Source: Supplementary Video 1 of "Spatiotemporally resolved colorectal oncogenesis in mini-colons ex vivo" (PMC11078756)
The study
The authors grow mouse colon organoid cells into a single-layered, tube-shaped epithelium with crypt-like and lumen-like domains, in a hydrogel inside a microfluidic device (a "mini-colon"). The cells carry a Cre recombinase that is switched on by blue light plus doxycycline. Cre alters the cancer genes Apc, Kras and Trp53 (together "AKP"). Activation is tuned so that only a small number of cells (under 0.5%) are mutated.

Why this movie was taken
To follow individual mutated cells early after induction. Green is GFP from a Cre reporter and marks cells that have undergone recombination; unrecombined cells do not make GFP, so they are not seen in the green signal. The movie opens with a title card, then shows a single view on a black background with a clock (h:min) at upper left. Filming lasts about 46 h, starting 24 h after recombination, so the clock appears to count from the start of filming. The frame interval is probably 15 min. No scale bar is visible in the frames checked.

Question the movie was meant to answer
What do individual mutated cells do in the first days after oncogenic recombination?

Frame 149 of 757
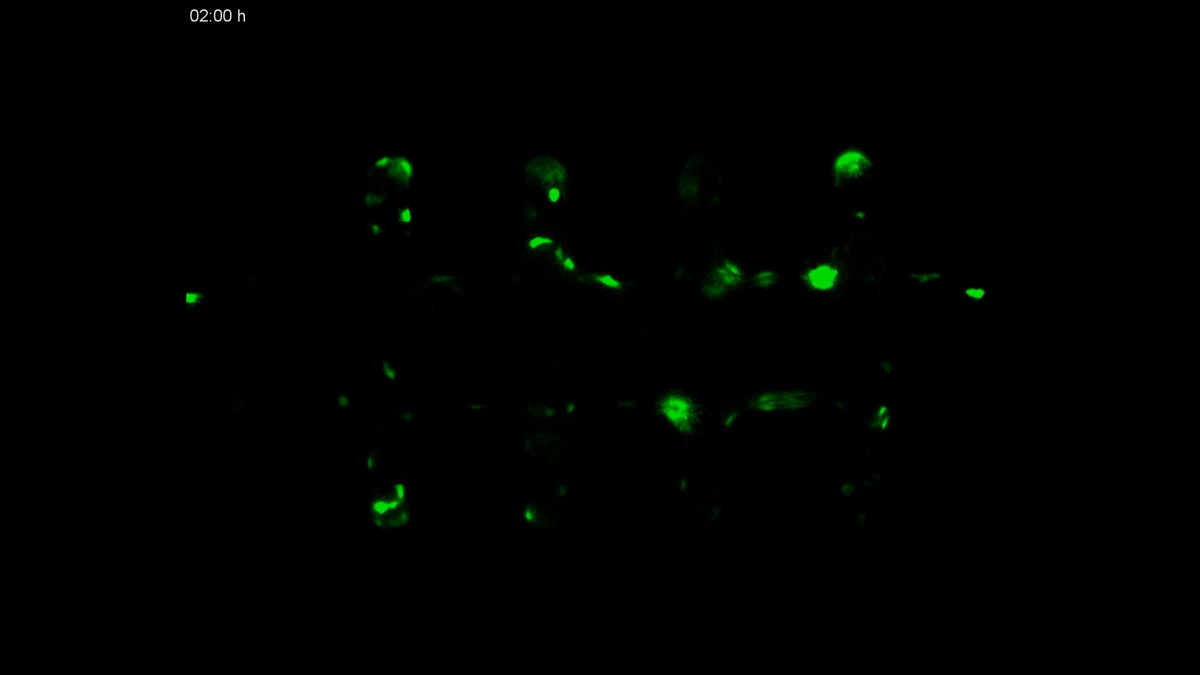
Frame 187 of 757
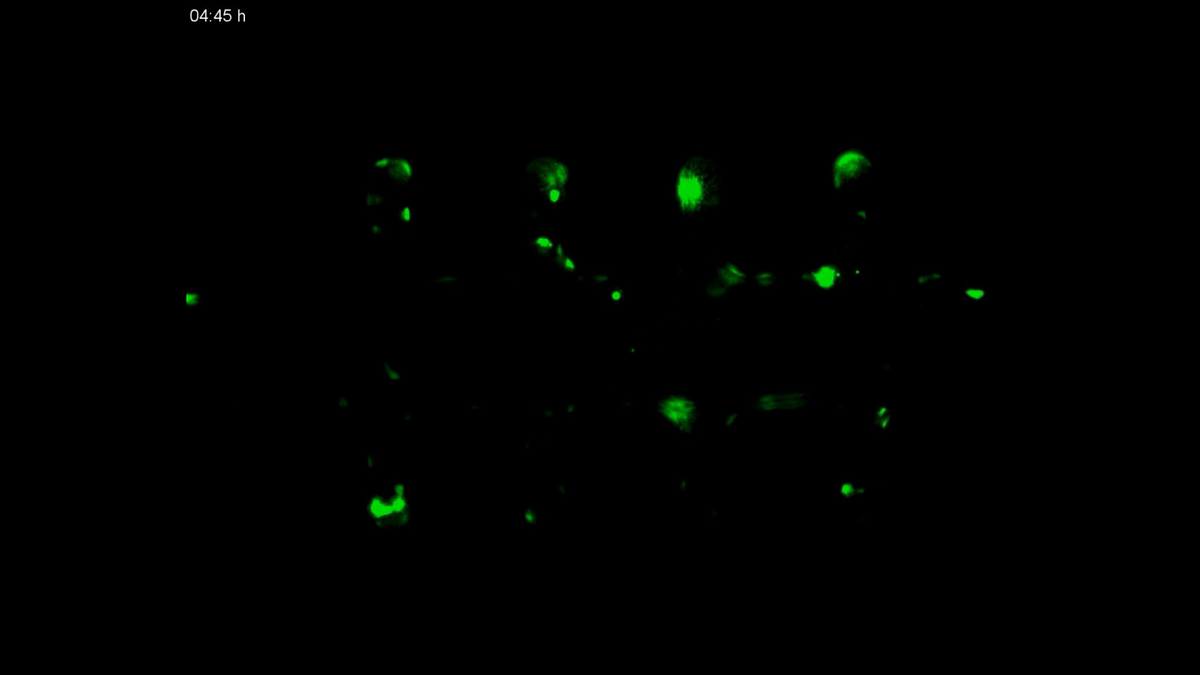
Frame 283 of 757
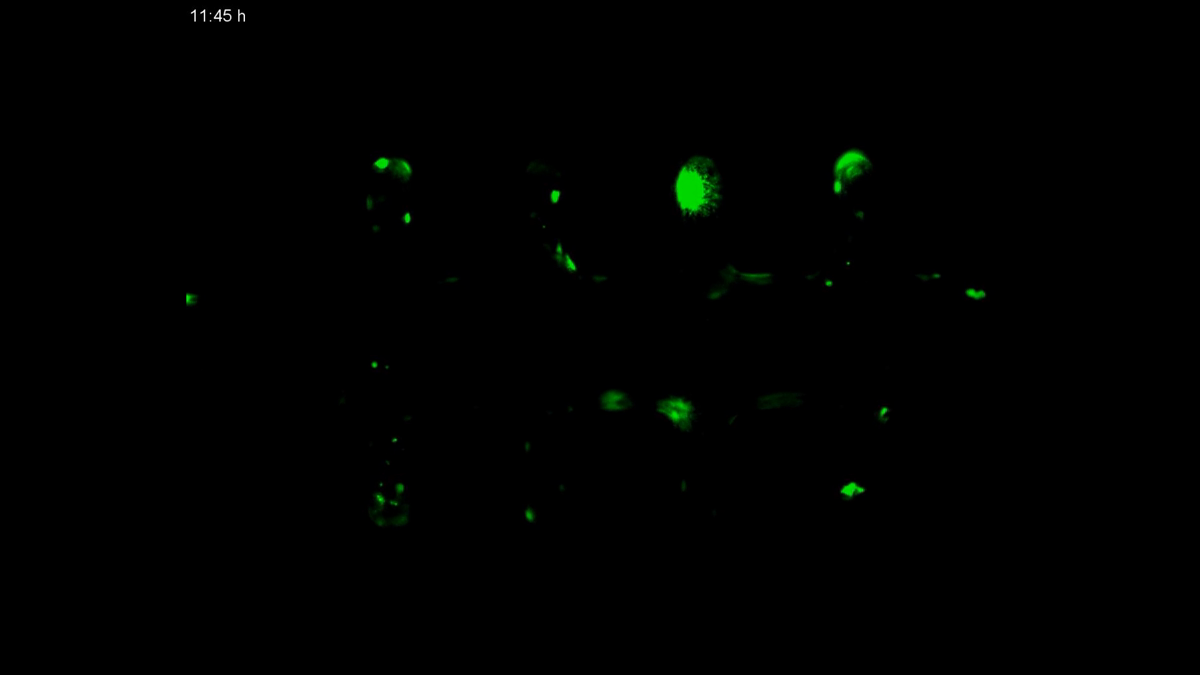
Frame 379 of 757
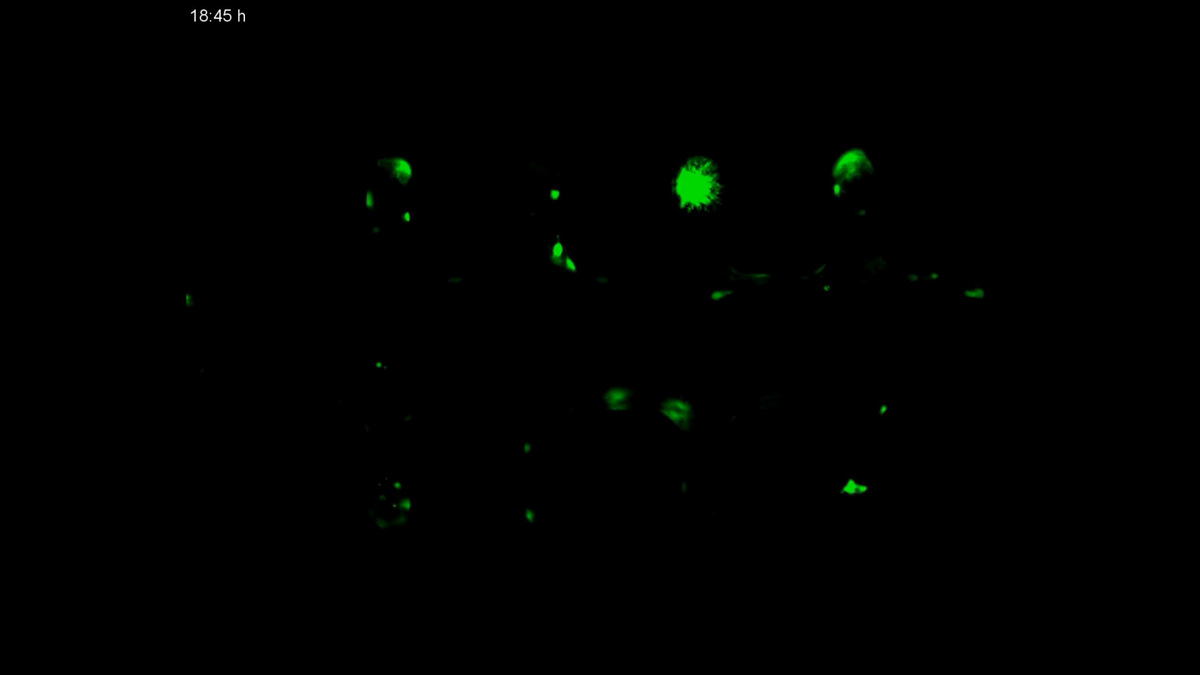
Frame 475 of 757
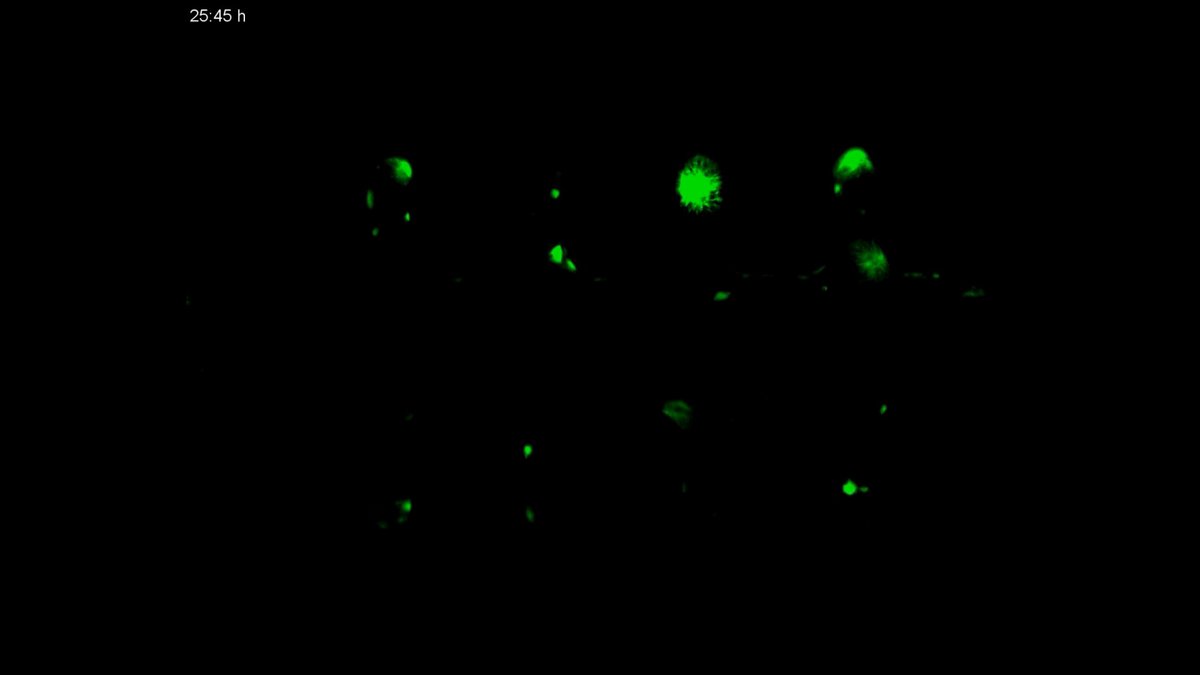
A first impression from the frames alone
Cell shape appears to predict how a recombined cell is lost: broad patches vanish at once, compact bodies fragment. Seen: the compact bodies that die round or condense and scatter GFP-positive fragments over hours. The broad patch in the second upper pocket loses almost all its signal at 10:00-10:15 h, and one lower-wall patch at 22:00-22:15 h, both without fragments and with a neighbour unchanged. The notes describe the two loss modes but not this link to prior shape. Inference: the broad patches may be thin, spread cells that leak GFP when the membrane ruptures, or that peel off whole, whereas compact cells die by apoptosis. There are few cases, and one late dim wall cell also vanishes abruptly, so the link is provisional.

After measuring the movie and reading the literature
Patch shape not shown to predict cell loss
In one film of mutated mouse colon cells, two of five lost broad green patches and four of nine lost compact bodies ended in a sudden drop within 15 minutes, so shape does not predict sudden loss here, although visible scattering of pieces was seen only from compact bodies (three of nine).

What cannot be tested comes first. The movie has one green channel, one view and one mini-colon; with no death, membrane or nuclear marker, the cause of any loss is unknown.

Mutated colon cells disappear here in more than one way. The first reader proposed that shape decides: broad patches vanish at once, compact bodies fragment. I counted 14 sites that lost most of their signal, classed by eye. A final drop of at least 80% within 15 min ended 2 of 5 broad and 4 of 9 compact sites (Fisher p = 1.0). Three further broad sites never vanished. Shape therefore does not predict sudden loss in this movie.

Part of the reader's pattern survives as a hint. Fragments were detected at 3 of 9 compact sites and 0 of 5 broad ones (p = 0.26), and sudden loss without earlier fragments was 2 of 5 against 2 of 9 (p = 0.58). Fragmenting sites were also the brightest, so detectability may contribute.

The two named broad losses are real. The second-pocket patch loses 92% of its signal at 10:00-10:15 and the lower-wall patch all of it at 22:00-22:15, neighbours remaining. A detector that finds up to 22 fragments elsewhere finds one or two faint remnants and none. But the pocket patch had brightened for hours and already fallen to 38% of its peak; its last step, 35% of peak, resembles that of a compact body that had earlier scattered fragments (32%). Only the lower-wall patch drops from near full signal, more than any compact site, which speaks for the reader. Its loss coincides with two distant small bodies vanishing. Since the lumen is perfused daily, washing-out is a fair rival to rupture, though perfusion during filming is not stated.

'Broad' is probably not a cell shape: scaled from Extended Data Fig. 2c, the pocket patch is 80-95 um wide, more likely several cells or blurred cells on the tube's roof or floor (inference). That figure, apparently the same mini-colon, still shows a cell in the 'lost' pocket cap but none at the 22:00 site.

The paper names apoptosis and shedding. Extended Data Figs 1, 2 and 4 and Fig. 1 show no loss by shape. Both fragmenting and whole-cell loss are described in gut epithelium (PMC4441880). What is left as new is modest: both kinds of loss can be seen in one AKP mini-colon.

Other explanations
1. Reader's version: broad sites go whole, compact ones fragment. For: 0/5 v 3/9 fragmenting; x 615 is the largest single drop. Against: 3/5 lost broad sites fade slowly; 4/9 compact sites end suddenly; all p >= 0.26. Fragmenting sites are also the brightest (saturated), so dim patches' fragments might be missed. 0.2.
2. Membrane rupture. For: GFP is lost with membrane damage but kept in apoptosis (PMC6100089); no fragments. Against: pocket patch brightens and declines first; no dye. 0.25 for either event; 0.05 as a result of shape.
3. Detachment or lumen flow. For: daily luminal perfusion; x 615 goes with two remote bodies. Against: the roughly 1.5 px displacement follows two intervals later (22:30->22:45); perfusion during filming not stated. 0.5 for 22:00, 0.3 for 10:00.
4. Movement out of focus. For: single widefield view; Extended Data Fig. 2c still segments a cell in the pocket cap. Against: neighbours unchanged; x 615 does not return and is absent from that figure. 0.15.
5. Display threshold or splice. Against: 64 to 1 in one step beside unchanged neighbours, no global change. It can explain some slow fading. 0.05.

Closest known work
Nearest: PMC4441880 (opened), review of intestinal epithelial shedding; describes both pinched-off apoptotic fragments and whole-cell extrusion. Same: both loss modes in gut epithelium. Differs: mostly in vivo small intestine, no AKP mutants. Left as new: only that both kinds of loss can be seen among recombined cells of one AKP mini-colon.
PMC11078756 (opened): source; apoptosis and shedding from this movie, modes not separated.
PMC6100089 (opened): GFP lost with membrane damage, retained in apoptotic A549 cells; flow cytometry, no shape.
PMC12247696 (opened): APC truncation raises tension and impairs apoptotic extrusion, including organoids; not about fragmentation or shape.
PMC6224566 (search result only): Src-transformed cells extrude by splitting.
Searches on shape and death mode gave no match.

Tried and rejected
Misplaced boxes in a check (clipped axis labels); redone in a check. Splice or brightness jump at 10:00 or 22:00: none. Stage drift: at most about 1 px per step. Edge sharpness as an objective shape score: broad 0.14-0.24 and compact 0.22-0.27 overlap; saturation and halo confound it, so classes remain by eye. Fisher table with 2/5 broad steps over 0.4 of peak (p = 0.11): wrong count, since the pocket patch step is 0.35; correct count 1/5 v 0/9. Perfusion flush at 22:00: suggestive, post hoc. Other movies: no GFP.

